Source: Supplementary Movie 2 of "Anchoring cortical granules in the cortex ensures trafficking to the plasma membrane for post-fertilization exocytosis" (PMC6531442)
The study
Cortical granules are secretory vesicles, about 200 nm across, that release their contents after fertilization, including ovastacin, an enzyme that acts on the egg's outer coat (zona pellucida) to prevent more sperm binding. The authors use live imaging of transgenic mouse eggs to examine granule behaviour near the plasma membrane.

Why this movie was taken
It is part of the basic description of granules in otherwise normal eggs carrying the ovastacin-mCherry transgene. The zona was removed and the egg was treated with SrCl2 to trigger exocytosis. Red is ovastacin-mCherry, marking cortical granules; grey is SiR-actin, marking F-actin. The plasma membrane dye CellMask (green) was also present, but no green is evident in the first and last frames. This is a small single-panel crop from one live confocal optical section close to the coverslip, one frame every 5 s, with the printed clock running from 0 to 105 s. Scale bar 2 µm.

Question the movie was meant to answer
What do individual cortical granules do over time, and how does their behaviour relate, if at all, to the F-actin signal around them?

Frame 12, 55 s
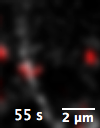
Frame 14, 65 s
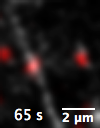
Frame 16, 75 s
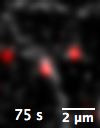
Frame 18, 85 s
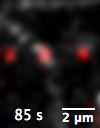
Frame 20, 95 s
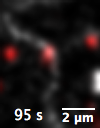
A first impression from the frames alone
The brightest granule starts jumping farther as F-actin appears at its ends. Seen: by eye, its steps average about 0.2-0.25 µm per 5 s up to 60 s, then about 0.5 µm afterwards, with the last three about 0.7-0.9 µm. F-actin caps become clear at its ends at 60-65 s and recur in changing positions. The left granule stays almost still over the same period. Inference: this granule may have been captured by a filament bundle or acquired actin or motors, switching from slow drift to bursts. That before-and-after change within one granule says more than a static overlap. The granule is partly clipped by the crop from about 25 to 50 s, so the earlier steps are less reliable.

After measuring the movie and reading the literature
Granule jumps farther late; actin's role unproven
One secretory granule in one mouse egg takes longer steps late in the movie, in two bursts and with more actin filament signal around it, but actin already touched it at the start and did not rise before the jumps, so whether actin capture caused them cannot be told.

The first reader saw the brightest granule begin to jump farther at about 60 s as F-actin caps appeared at its ends, and suggested capture by a filament or gain of actin or motors.

In this granule, one of three that could be compared, the average step doubles, from 0.26 to 0.52 um per 5 s (shuffle p=0.004). Drift, clipping and focus do not explain it. But it is no clean switch at 60 s: there are two bursts with a return to 0.20-0.31 um, an early unclipped step is already 0.49 um, and without the last three steps the difference is 0.38 versus 0.26 (p=0.065). The left granule stays slow, although its small steps also double.

The caps are not new. Actin touches the granule in the first frame, while it hardly moves. Actin around it does rise late, also relative to its surround, while the whole field brightens.

The decisive test, actin rising before the step, came out against capture: actin relates to the end of a step (rho 0.56-0.59) and not to its start or the frame before. A faster lead would be missed at 5 s. Over 111 granules in Movie 6, step size is unrelated to nearby actin, although a simulated 25% effect is detected; that movie has much smaller steps. The left granule has similar actin and barely moves.

One result speaks for an actin link. In the nine late steps the actin patch moves with the granule better than chance (rank 0.71, p=0.014 uncorrected; burst steps alone 0.70, p=0.06), and the same measurement gives 0.94 for the granule that the authors show being pulled in Movie 1. That granule runs straight (0.91), this one does not (0.23), and there actin did not rise beforehand. Jostling by the rearranging network, which I first preferred, failed its own test: surrounding actin change does not follow step size.

My reading (about 45%, inferred) is a granule already touching a small piece of actin and moving intermittently, partly with it. New capture is about 20%, jostling 15%, chance 15%, artefact 5%. What is seen is step size, late actin and partial co-movement; the cause is untested.

The paper prints this crop as Fig. 1c C2 but marks the strand granule; C1 and the text already report capture and pulling. Figs 5 and 7 add actin clearance, not tracks. In mouse oocytes, actin-bound non-directed motion broken by brief directed bursts is published with perturbations (PMC5187413), and carriage of vesicles by moving actin is known in chromaffin cells. This is one unreported example of a known kind.

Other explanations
1. New capture by a filament bundle, or acquisition of actin or motors, near 60 s (about 20%). FOR: late local actin excess; co-movement late but not early; the paper's C1 granule is pulled by actin. AGAINST: actin present at 0-10 s; no lead of actin over step; path straightness 0.23 against 0.91 in Movie 1's captured run; no link in Movie 6.
2. Passive jostling by whole-network rearrangement (about 15%). FOR: a new actin band enters and the field brightens from frame 14-15; the left granule's steps also double. AGAINST: I tested it, and frame-to-frame actin change around the granule does not follow step size (rho 0.05-0.29, all p>0.19).
3. Chance clustering in one granule picked after viewing (about 15%). FOR: leans on the last three steps; 21% of 21-step windows in Movie 6 show a two-fold change one way or the other with the same split (different microscope, smaller steps). AGAINST: shuffle p=0.003-0.004.
4. Clipping, drift or focus (about 5%). AGAINST: clipped fits agree, left granule steps stay under 0.2 um, amplitude stable. Out-of-plane motion cannot be excluded in one section.
Bleed-through as the cause of the caps: peaks often lie 0.4-0.7 um off the granule centre and change side, so unlikely.

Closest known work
Nearest, opened: PMC6531442 (source): same eggs and markers; actin captures and pulls a granule (C1) and a granule moves along actin (C2). Differs: other granules, no before/after step measurement.
PMC5187413 (opened, passages): Rab27a-marked cortical granules in mouse oocytes stay mostly actin-bound, with non-directed motion driven by actin dynamics, between transient (<10 s) directed bursts by myosin Va or Rab11a/myosin Vb hitchhiking. Same: intermittent speed-up in an actin network. Differs: maturing oocytes, many granules, perturbations.
PMC6190647 (opened, passages): chromaffin vesicles carried 0.5-0.6 um by moving F-actin fibres and cages, rarely by comets; different cell.
PMC5021521, PMC3906151: search openings only (Spir/myosin V on Rab11 vesicles; free/caged/directed vesicle maps).
Left as new: only this one granule's uneven pace with a simultaneous late rise in local actin; no new mechanism.

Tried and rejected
Drift, clipping and focus as the cause: rejected. Bleed-through: unlikely. Network jostling, my first preferred reading: tested on checking and lowered, since actin change around the granule does not follow step size. Step direction versus brightest actin side: the last four steps end with the patch 9-30 degrees from the travel direction, but earlier steps show no pattern and the side at step start predicts nothing overall. Within-phase lags: early end rho 0.58, p=0.048; late start rho -0.52, p=0.15; underpowered. Movie 1 lag over 50 frames: start rho -0.39, p=0.005, the opposite sign, because the granule slows once inside bright actin. Movie 6: within-track rho -0.011 at step start, p=0.75, none at step end; the test detects a simulated 1.25-fold step at each granule's top 20% actin frames (rho 0.07, p=0.0006), but it is TIRF with a median step of 0.08 um, so large jumps are rare. Movies 3, 4, 5, 7, 8 not opened: by description no actin label.

